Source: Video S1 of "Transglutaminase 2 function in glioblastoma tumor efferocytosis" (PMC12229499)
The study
The authors ask which cells in glioblastoma express transglutaminase 2 (TGM2), and whether TGM2 has a role in efferocytosis, the phagocytosis of apoptotic cells by macrophages. They use tumour sections, a mouse xenograft, patient-derived organoids and a cell culture assay.

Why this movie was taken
It shows the cell culture assay live, with no inhibitor mentioned. Human THP-1 monocytes were plated on a Bioptechs delta-T dish and differentiated into macrophages with PMA; they are unlabelled and seen in phase contrast (grey). Human Jurkat T cells carrying mCherry (red) were treated with staurosporine to induce apoptosis and added immediately before filming. It is a single panel, an edited region of interest with a red apoptotic Jurkat cell at the centre at the start, filmed with a 40× objective. It covers 37 to 124 min after the apoptotic cells were added; no clock is printed and the frame interval is not stated. Scale bar 10 µm.

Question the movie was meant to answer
What happens between the macrophages and the apoptotic Jurkat cell over this period, and on what time scale?

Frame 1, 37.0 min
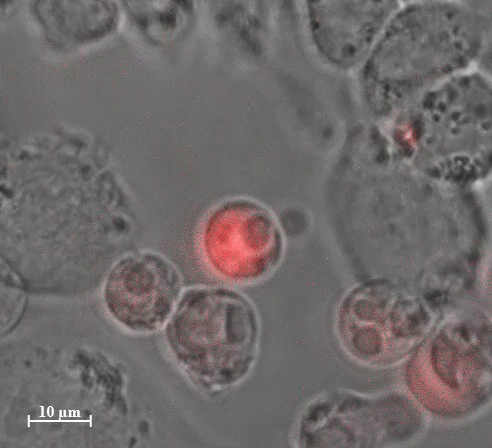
Efferocytosis, the clearance of dying cells by macrophages, is being set up here. Staurosporine, a broad kinase inhibitor, drives Jurkat T cells into caspase-dependent apoptosis. Such cells are known to expose phosphatidylserine, which macrophage receptors and bridging proteins recognise. Actin-driven membrane then wraps the corpse into a phagosome, which matures by fusing with lysosomes. TGM2 has been linked to this process in other macrophages; with no inhibitor mentioned, this movie should show the baseline course.

At 37 min the central Jurkat cell, about 12 µm across, is still free: no macrophage membrane visibly surrounds it. Its cytoplasm is full of mCherry, so its plasma membrane is probably still sealed, as in early apoptosis. A rounded inclusion with less mCherry is probably a condensed nuclear fragment or a vacuole, and the small unlabelled sphere at its edge may be a bleb or debris. The broad, flat, granular cells on either side, 20 µm or more wide, are the likely macrophages. The dimmer round cells nearby, packed with round bodies, could be weakly expressing apoptotic Jurkat cells or rounded macrophages holding cargo. A compact mCherry fragment among the macrophages may be earlier prey, but one frame cannot separate bound from engulfed.

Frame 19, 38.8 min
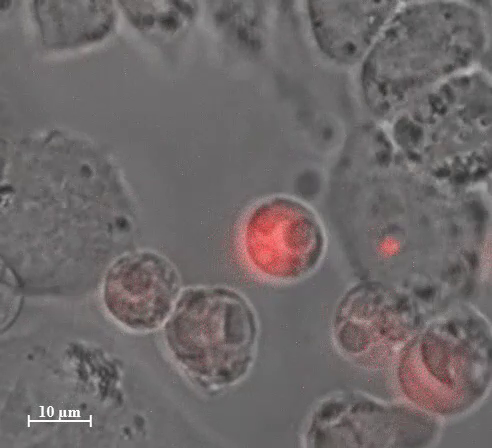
The apoptotic Jurkat cell is approaching the macrophage on its right, covering about 6 to 7 µm in under 2 min and closing the gap to roughly 1 to 2 µm. It stays round and full of mCherry, so its membrane is still probably sealed. The macrophage's visible edge barely advances, so the corpse is coming to the phagocyte. A dying, staurosporine-treated cell is unlikely to crawl this fast. A thin, unresolved macrophage protrusion may be reeling it in, but loose drift is also possible, although the two round cells beside it stay put. No cup has formed.

The small unlabelled sphere shifts independently of the Jurkat cell, so it is probably loose debris rather than the bleb suggested earlier.

The mCherry fragment between the macrophages is gone from that spot, and one now lies over the flat macrophage. If it is the same piece, it moved about 12 µm within 0.6 min, then more slowly. Motor-driven transport inside a phagosome could do this, but so could movement over the cell surface.

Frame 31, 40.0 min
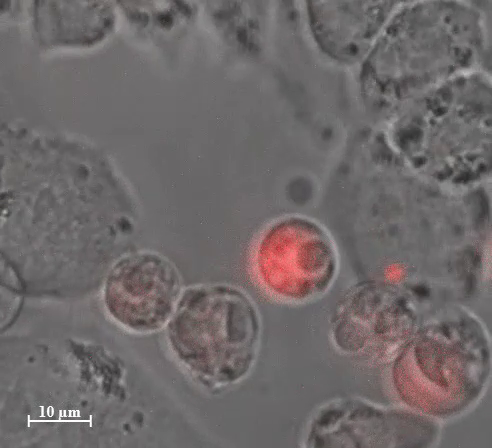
The apoptotic Jurkat cell is still free, and its path has turned. Instead of closing directly on the flat macrophage, it slides obliquely along that cell's margin, about 4 µm in 1.2 min, narrowing the gap to the rounded, body-packed cell from roughly 7 to 2-3 µm. This weakens the idea of a single tether reeling it straight into the flat macrophage. A pull from the rounded cell, if that is a phagocyte, or loose drift could explain the turn. The unlabelled sphere moves partly the opposite way, so uniform flow alone is unlikely. The Jurkat cell stays round and keeps its mCherry; no cup is visible.

The mCherry fragment moves about 6 µm to the border between the flat macrophage and the rounded cell, then backs up about 2 µm. Such stop-and-reverse motion fits microtubule motors carrying a phagosome, but loosely attached surface debris could do the same. Inside the rounded cell, the bodies shift, so its contents are mobile.

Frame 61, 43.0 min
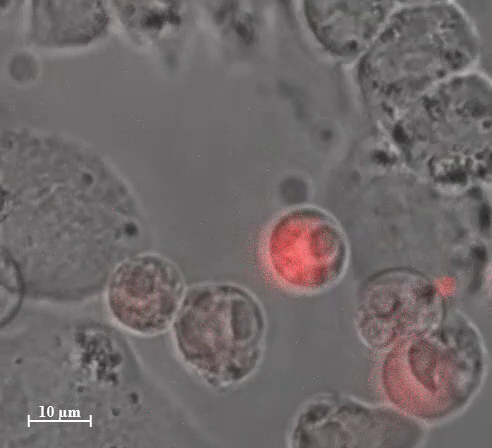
The apoptotic Jurkat cell seems to have reached the flat macrophage's margin but is not yet being engulfed. It creeps only about 2-3 µm in 3 min, far slower than its earlier approach, which could mean that receptors on the margin have begun to hold it; waning drift would look similar. It stays round and filled with mCherry, and no cup rises around it.

The rounded, body-packed cell moves more, about 4-5 µm, further over the flat macrophage. Its outline becomes a smoother dome while its internal bodies rearrange. Because it shifts away from the Jurkat cell and the gap widens slightly, the earlier idea that it was pulling the corpse now looks unlikely. It may itself be bound prey carried by the macrophage, or a phagocyte changing shape.

The mCherry fragment travels about 8 µm in steps, pausing near a dense granule and then passing the rounded cell's edge. That fits intermittent motor transport in the flat macrophage, though surface movement remains possible.

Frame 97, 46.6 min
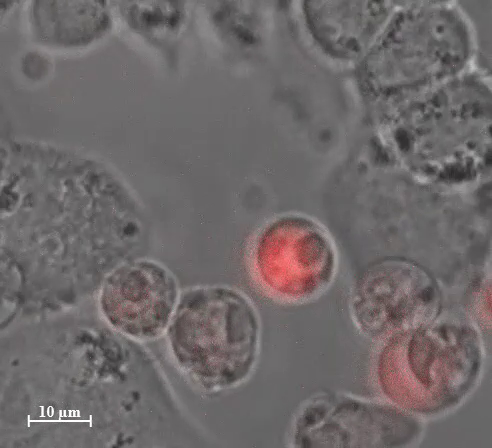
The apoptotic Jurkat cell has not been captured and now retreats from the flat macrophage, creeping about 2-3 µm back over 3.6 min, so my suggestion that receptors on the margin were beginning to hold it looks wrong. Any contact was probably too weak to trigger the actin-driven wrapping that engulfment needs. The loose unlabelled sphere drifts about 6 µm in roughly the same direction as it fades from focus, so gentle fluid movement could carry both. The Jurkat cell stays round, keeps its mCherry and barely rotates, as though sliding rather than rolling.

The mCherry fragment travels another 6 µm in about 2 min, toward a larger mCherry-bearing body that is coming into view, and is then lost beside it. It could have joined or passed behind that body; phagosome fusion cannot be judged from this.

The rounded, body-packed cell keeps remodelling: its two distinct rounded bodies become less separate beneath a smooth dome, while its own weak mCherry signal shows no clear change.

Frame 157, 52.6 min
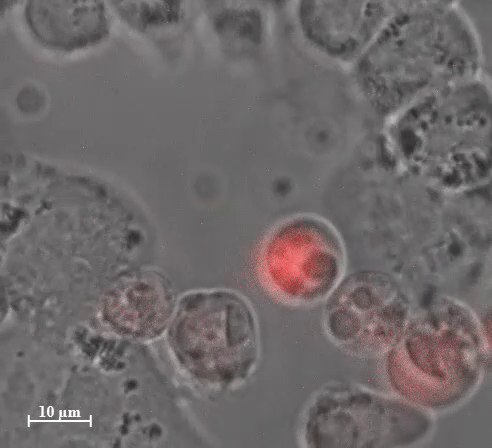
The rounded, body-packed cell, not the flat macrophage, now meets the apoptotic Jurkat cell. It moves about 5 µm toward the corpse, fastest around 49 min, and closes a gap of 4-5 µm until their margins appear to touch. The Jurkat cell shifts only about 1 µm, so my earlier dismissal of this pair was premature. If the rounded cell is a phagocyte, this could be active approach and binding; if it is another corpse, the macrophage beneath may be carrying it. Its two internal bodies become distinct again, so their apparent merging was probably rearrangement or focus, not phagosome fusion.

The Jurkat cell's inclusion swings toward the contact, suggesting slight rotation or internal movement. Its mCherry is retained and no cup forms, so contact is not yet engulfment.

Beside the left macrophage, the smaller round cell loses its crisp phase edge as that macrophage's margin advances about 2 µm. The macrophage may be starting to cover it, although flattening or local defocus would look similar.

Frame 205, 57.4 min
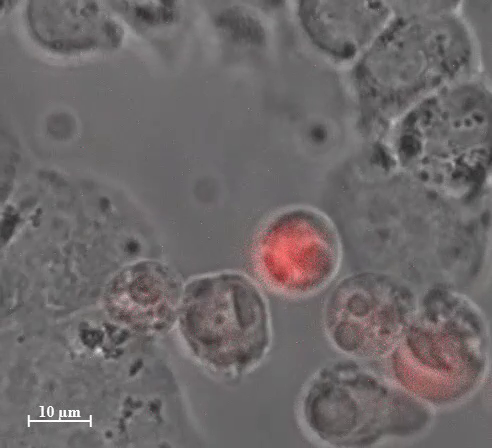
The apoptotic Jurkat cell trades one neighbour for another without being engulfed. The rounded cell nearer the left macrophage, ragged on its far side, moves about 2-3 µm toward the corpse, and their margins appear to meet by about 55 min. The body-packed cell stays against the opposite side until 56.6 min, then a gap of 1-2 µm opens as the Jurkat cell shifts away. That contact was therefore brief or weakly adhesive; it did not become stable binding. The ragged cell could be a phagocyte making contact, or another corpse carried by the macrophage beside it.

The Jurkat cell keeps its mCherry and round outline, with no cup. Its inclusion loses contrast late, probably from rotation or a small focal change.

The smaller round cell beside the left macrophage regains a clear outline, which weakens my suggestion that it was being covered. In the tailed cell below, a round body about 8 µm wide becomes distinct; it could be a nucleus, vacuole or phagosome.

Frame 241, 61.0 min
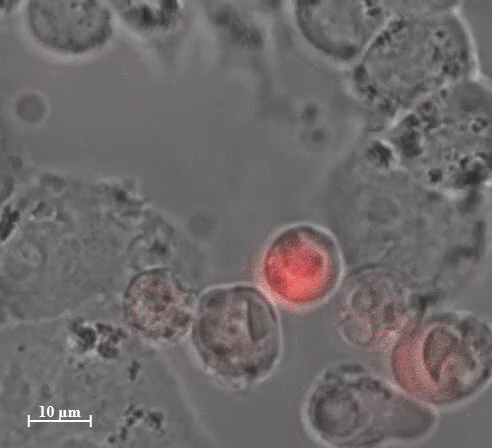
The left macrophage is probably extending toward the apoptotic Jurkat cell and carrying or pushing its attached neighbours with it. From about 58.6 min its margin turns uneven and granular beside the smaller round cell and appears to advance 3-4 µm. The smaller cell and the ragged cell shift 2-3 µm the same way, as expected if an actin-driven lamella were moving them.

The Jurkat cell stays almost still until 60.4 min, then moves about 2 µm in 0.6 min without separating from the ragged cell, so that contact is outlasting the one with the body-packed cell. It ends close to the body-packed cell again, perhaps touching. It remains round and mCherry-filled, with no cup, so adhesion without engulfment is the most this supports.

In the larger mCherry-bearing body, the labelled crescent swings from its lower side toward the Jurkat cell as an unlabelled inner body becomes distinct. This fits rotation of a corpse containing a nucleus or vacuole; a phagocyte overlapping prey is also possible.

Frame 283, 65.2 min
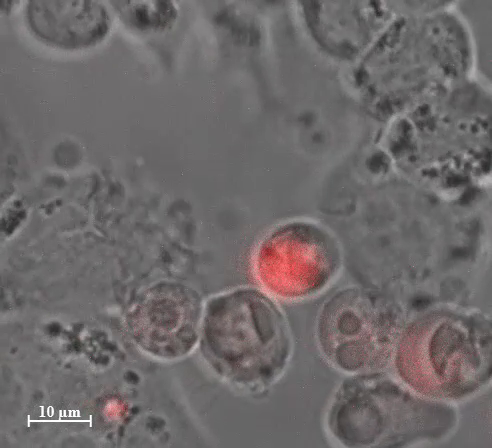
The flat macrophage makes its clearest contact so far with the apoptotic Jurkat cell, then lets go. From 61.6 min small folds rise on its surface beside the corpse, and at 62.2-64.0 min the corpse's bright phase rim, complete until then, is broken where those folds lie. That rim forms against medium, so its local loss suggests macrophage membrane resting on the corpse, probably an actin-driven ruffle testing it. By 65.2 min the rim is whole again, so the grip did not last.

The body-packed cell also touches at about 62.4-63.8 min, then leaves a 2-3 µm gap; the ragged cell alone stays attached.

The corpse becomes slightly oval, with an mCherry-poor crescent facing the flat macrophage. The mCherry image lies 1-1.5 µm off the phase image throughout, which explains much of it; the rest could be a blister, a vacuole or rotation. Bright mCherry argues against gross membrane rupture.

The left macrophage's ruffled margin advances 2-3 µm, but out-of-focus spheres drift 4-10 µm partly the same way, which weakens my suggestion that its lamella pushed the neighbours.

An mCherry fragment appears over the lower left macrophage at 64.0 min and then shifts several micrometres, either debris landing or a phagosome entering focus.

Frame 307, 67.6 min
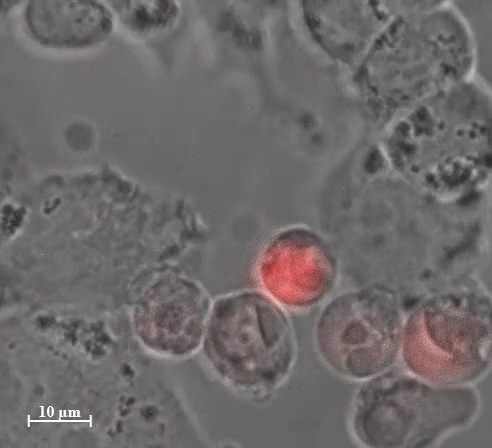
The apoptotic Jurkat cell stays bound to the ragged cell, now for over 10 min, while the flat macrophage mostly keeps off it. The bright phase rim around the corpse is complete from 65.2 to 67.0 min and begins to fade on the macrophage side only at 67.6 min, so contact there may just be resuming. The corpse rounds up, its longest diameter falling from about 13 to 12 µm, and its mCherry-poor zone comes to lie mainly as a cap on the side away from the ragged cell. A retracting blister fits, as does rotation of an oval cell; the channel offset makes the crescent a weak guide. mCherry is retained.

The left macrophage pushes its ruffled margin another 2-3 µm toward the corpse, over the shoulder of the smaller round cell, consistent with active actin-driven spreading, though contact with the corpse is not visible.

The body-packed cell rounds up and its gap to the Jurkat cell narrows slightly, while the tailed cell below slides about 4 µm away from the ragged cell.

The mCherry fragment jumps about 6 µm between successive images and then leaves view while nearby granules barely move, which fits loose debris or independent vesicle transport.

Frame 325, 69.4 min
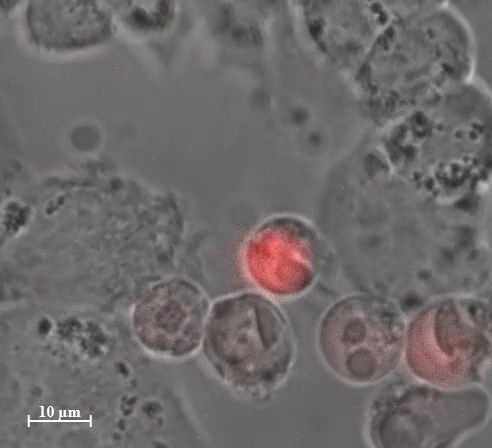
The flat macrophage is probably touching the apoptotic Jurkat cell again, and this time something stays between them. At 68.2 min a bulge widens the corpse's outline on that side as the bright phase rim there is lost; by 68.8 min only a small nub remains. Between 68.8 and 69.4 min the Jurkat cell moves about 2 µm away, leaving a faint veil on its flank and a thin strand pointing toward the body-packed cell and flat macrophage. The veil stays on the macrophage side and the rim elsewhere remains bright, so a macrophage process fits best, though a bleb or a membrane tether drawn from the corpse is possible. It still appears to touch the ragged cell, and bright mCherry argues against rupture.

The left macrophage's ruffles flatten or withdraw 3-4 µm from 68.8 min, clearing the smaller round cell's shoulder, so its earlier advance was exploratory rather than sustained.

The body-packed cell rounds up as its two inner bodies sharpen, though a focal shift may contribute.

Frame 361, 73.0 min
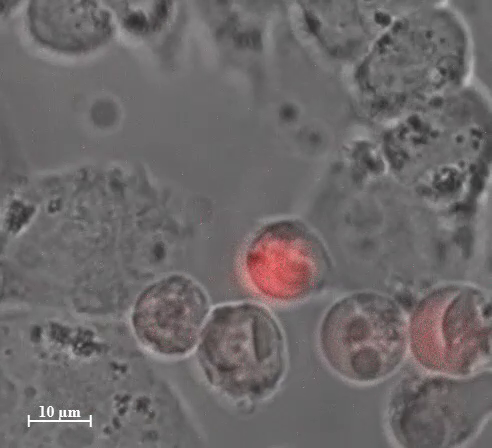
The flat macrophage may now be beginning a more lasting hold on the apoptotic Jurkat cell. The thin strand disappears by 70.6 min, while the faint veil is replaced by a smooth, mCherry-poor rim that follows the corpse's curve on the macrophage side; by 73 min a thin dark fold arcs just outside the corpse there. A faint margin also runs from the base of this rim toward the body-packed cell, as expected if a macrophage lamella were reaching the corpse. The corpse's outline widens from about 12 to 13-14 µm, so a bleb of its own could contribute. No closed cup is visible, and mCherry remains bright.

The ragged cell shifts 1-2 µm away, leaving its contact with the corpse narrow or possibly broken.

The left macrophage throws up new ruffles near its outer margin at 70-70.6 min, which then fade inward, consistent with actin-driven ruffling without net advance. In the mCherry-bearing body, the labelled crescent swings from underneath to the side facing the body-packed cell, further supporting rotation.

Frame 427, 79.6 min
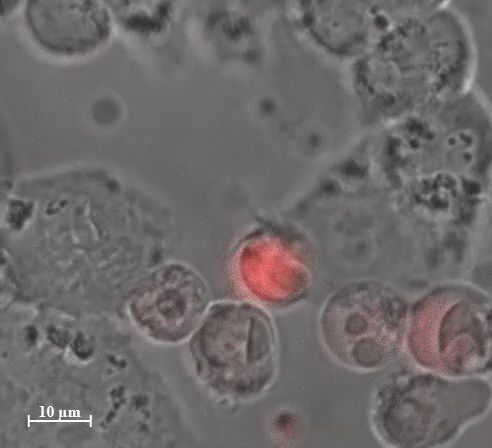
The flat macrophage is now extending its leading edge over the apoptotic Jurkat cell, the strongest sign so far that it is the phagocyte. From 73.6 min folds arch over the corpse's far shoulder, and at 74.8 min a thin membrane veil stands on its free flank; ruffles follow the macrophage side at 76.0 min. By 78.5 min the macrophage's margin runs straight to the corpse, and by 79.6 min a dark fold lies over the far shoulder. Such quick turnover suggests actin-driven ruffling. Dense granules spread several micrometres along the same edge, probably as cytoplasm flows into the extension.

The corpse's bright phase rim fades on the macrophage side and then over the far shoulder, but stays bright toward the ragged cell, so this is not simply a change of focus. Fading where the macrophage lies fits a corpse becoming embedded in macrophage cytoplasm, as in a partial cup. The corpse creeps only about 1.5 µm, stays close to the ragged cell and keeps its mCherry; closure is not shown.

The left macrophage ruffles over its upper surface without net advance. A small mCherry-bearing body, probably a loose apoptotic fragment, drifts in and out of view.

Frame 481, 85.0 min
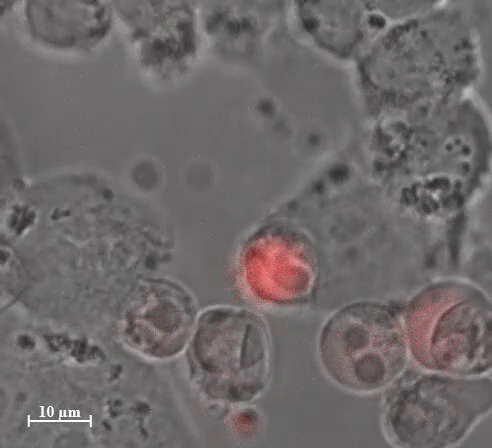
The flat macrophage is spreading around the apoptotic Jurkat cell, now from both sides, which makes it the likeliest phagocyte here. A thin spike about 4 µm long projects from the corpse's far shoulder at 80.2 min and is gone by 81.4 min, while further folds appear on the ragged-cell side at 82.0-83.2 min, consistent with actin-driven probing. By 85 min the macrophage's upper margin runs onto the corpse's far shoulder, and a second margin extends from the corpse's base to the body-packed cell, so the corpse sits at the tip of a broad lamella. Its free side still has a bright phase rim, so enclosure looks partial.

The ragged cell swings about 5 µm away between 82.0 and 82.6 min, breaking its long contact, then returns part of the way and leaves a 1-2 µm gap. The corpse moves less than 1 µm meanwhile, so it is no longer carried by that neighbour; anchorage by the macrophage is the likely reason. The body-packed cell moves about 2 µm farther away after 84 min.

mCherry remains bright, arguing against rupture or advanced digestion. A rounded internal body sharpens on the corpse's macrophage side, probably through rotation or focus.

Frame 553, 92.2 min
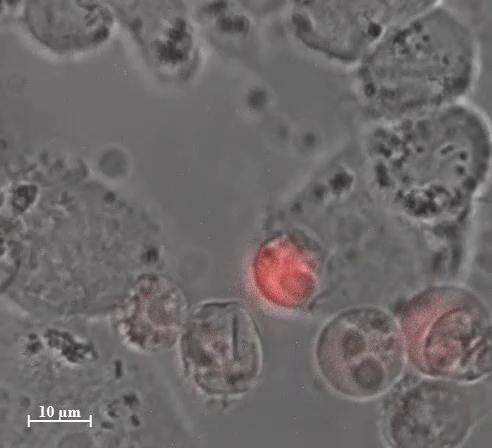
The flat macrophage keeps probing around the apoptotic Jurkat cell and may be starting to draw it inward. Thin dark folds or spikes project on both sides of the corpse at 87.4 min, and shorter ones recur near its far shoulder at 89.8-91 min. Their brief lifetimes suggest actin-driven ruffles rather than a settled cup. After about 89.8 min the corpse shifts 1-1.5 µm toward the macrophage body, fitting anchorage with gentle retraction, though this is small enough to be drift. Its mCherry stays bright and no closed cup is visible.

The ragged cell edges back toward the corpse until 91 min, then withdraws 2-3 µm by 92.2 min without taking the corpse along, so that contact, if remade, was again weak.

The smaller round cell's margin becomes beaded and granular from about 88 min, perhaps surface blebbing of a dying cell. The left macrophage's folds beside it subside, while new ruffles arise on its opposite margin at 91-92.2 min, so its activity has shifted away from the corpse. The loose mCherry fragment drifts out of view.

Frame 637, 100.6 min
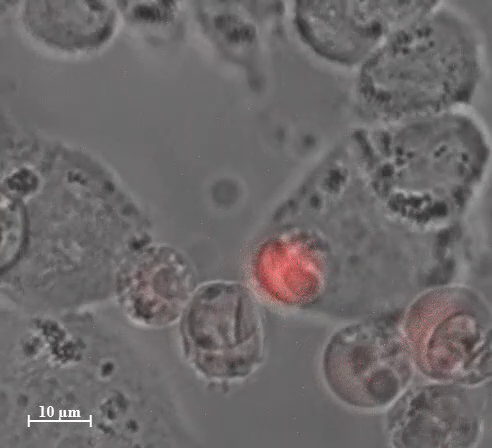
The flat macrophage is probably closing its membrane over the free side of the apoptotic Jurkat cell. At 95.8-97.0 min short folds project from that side toward the ragged cell, and at 97.6 min a thin membrane arc runs about 1 µm outside the corpse. From 98.2 min the free side is edged by a broader dark band, its outer limit 0.5-1 µm farther out than before, which persists to 100.6 min. A ruffle that wraps the corpse and then lies flat against it would produce this sequence, so the corpse is probably enclosed or nearly so, though sealing is below what phase contrast can show. The macrophage's margins now run smoothly to both flanks of the corpse.

The corpse moves only about 1 µm in 8 min, while a loose, out-of-focus sphere drifts about 18 µm across the open space, so it is firmly held; my suggestion of inward pulling is not sustained. mCherry stays bright.

The ragged cell moves 2-3 µm after 95 min and comes back close to the corpse without displacing it. The smaller round cell travels about 4 µm the same way, while the left macrophage's ruffled margin smooths, consistent with the macrophage carrying its attached neighbours.

The body-packed cell shifts 1-2 µm away, and granular folds overlap its upper side, possibly macrophage membrane.

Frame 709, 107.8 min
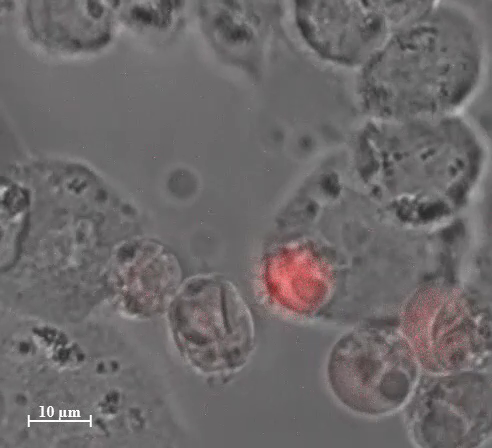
The flat macrophage is probably starting to retract with the apoptotic Jurkat cell held at its edge. The corpse moves about 2 µm toward the macrophage's body over 7 min, while the macrophage's upper margin draws back 1-2 µm and becomes more curved. Because edge and corpse move together, actomyosin-driven retraction carrying held prey fits better than a fresh round of membrane extension. The dark band along the corpse's free side persists, as expected if a macrophage layer still covers it, although a thickened corpse margin could look similar. Bright mCherry argues against rupture or advanced digestion. A thin projection about 1-2 µm long on the corpse's macrophage side at 107.8 min could be a filopodium or membrane tether.

The left macrophage also withdraws its upper margin by several micrometres, and the smaller round cell and ragged cell shift about 2 µm the same way, supporting attachment to it. A 1-2 µm gap opens beside the corpse by 107.8 min, so the ragged cell's contact failed again.

The larger mCherry-bearing body loses its smooth, domed outline after 106.6 min and looks folded. A collapsing blister could do this, as could rotation or focus.

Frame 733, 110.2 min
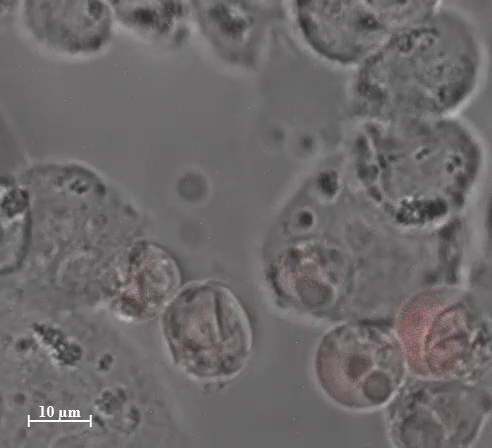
The apoptotic Jurkat cell abruptly loses about 90% of its mCherry between two successive images, 109.6 and 110.2 min, most likely because its plasma membrane gives way and the soluble protein escapes. The signal is bright and steady over the preceding minutes, and neighbouring cells keep theirs, so bleaching or a lost channel is unlikely. Lysosomal digestion should be slower, and mCherry resists acid quenching (PMC3931630). The corpse persists as a granular body with its round inclusion intact, so it lyses without disintegrating.

The flat macrophage's smooth margin now clearly passes 1-2 µm outside the corpse's free side, and a curved boundary lies a similar distance outside it on the macrophage side. The corpse therefore lies within the macrophage's outline, probably in a phagosome or deep cup. A sealed phagosome should retain mCherry, and dilution into macrophage cytoplasm should raise the signal there, but no rise is seen. Escape to the medium through an opening is therefore the simplest reading. Whether engulfment triggered lysis or secondary necrosis simply coincided is unclear.

The larger mCherry-bearing body regains its smooth dome by about 109 min, arguing against lasting blister collapse.

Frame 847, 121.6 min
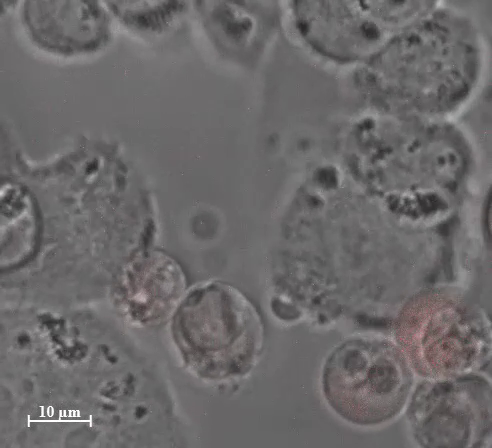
The apoptotic Jurkat cell is collapsing into fragments, so my statement that it lysed without disintegrating holds only for the first moments. Its residual mCherry is gone by 112.1 min, its outline shrinks and breaks up, and by 115.9 min only a granular patch and a smooth, phase-dense body about 5 µm wide remain. That body matches the size of the earlier inclusion, so it is probably condensed nucleus, although a vacuole is possible. It settles at the flat macrophage's margin, bulging slightly beyond it, and barely changes afterwards. Loss of this much structure within minutes fits mechanical collapse after lysis better than lysosomal digestion, which usually takes longer. The granules may be corpse fragments inside the macrophage or macrophage vesicles filling the vacated space; a sealed phagosome still cannot be shown.

The left macrophage ruffles strongly from 114 min and advances several micrometres into open space, consistent with actin-driven spreading, but not toward the remnant.

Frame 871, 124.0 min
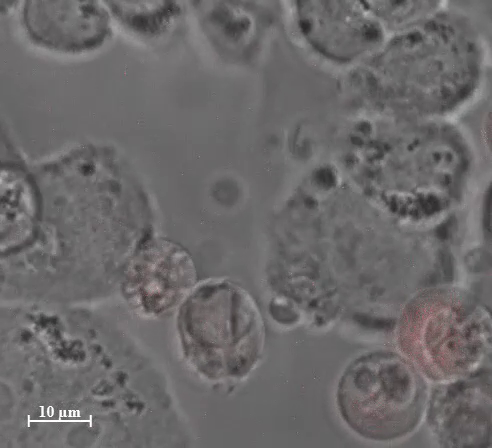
The flat macrophage keeps the remains of the Jurkat cell at its margin without visibly processing them further. The smooth, phase-dense body stays about 5 µm wide and in place, as it has for about 8 min since the collapse, while the adjoining granules rearrange slightly. Condensed chromatin that has yet to be digested would persist like this, and lysosomal breakdown probably needs longer. No mCherry clearly returns, and the body still bulges from the edge, so binding or partial enclosure of this remnant remains as plausible as a sealed phagosome.

The left macrophage's spiky upper margin smooths and draws back 1-2 µm, consistent with subsiding actin ruffles. The smaller round cell shifts about 2 µm toward open space, mostly after 123.6 min, and the body-packed cell moves 3-4 µm away.

In this movie, the flat macrophage touches the corpse and lets go at about 62-64 min, holds it from roughly 73-80 min and probably wraps its free side near 97 min. mCherry loss occurs within 0.6 min near 110 min, and fragmentation follows over about 6 min. The sequence fits macrophage engulfment followed by corpse lysis, but does not establish digestion in a sealed phagosome.

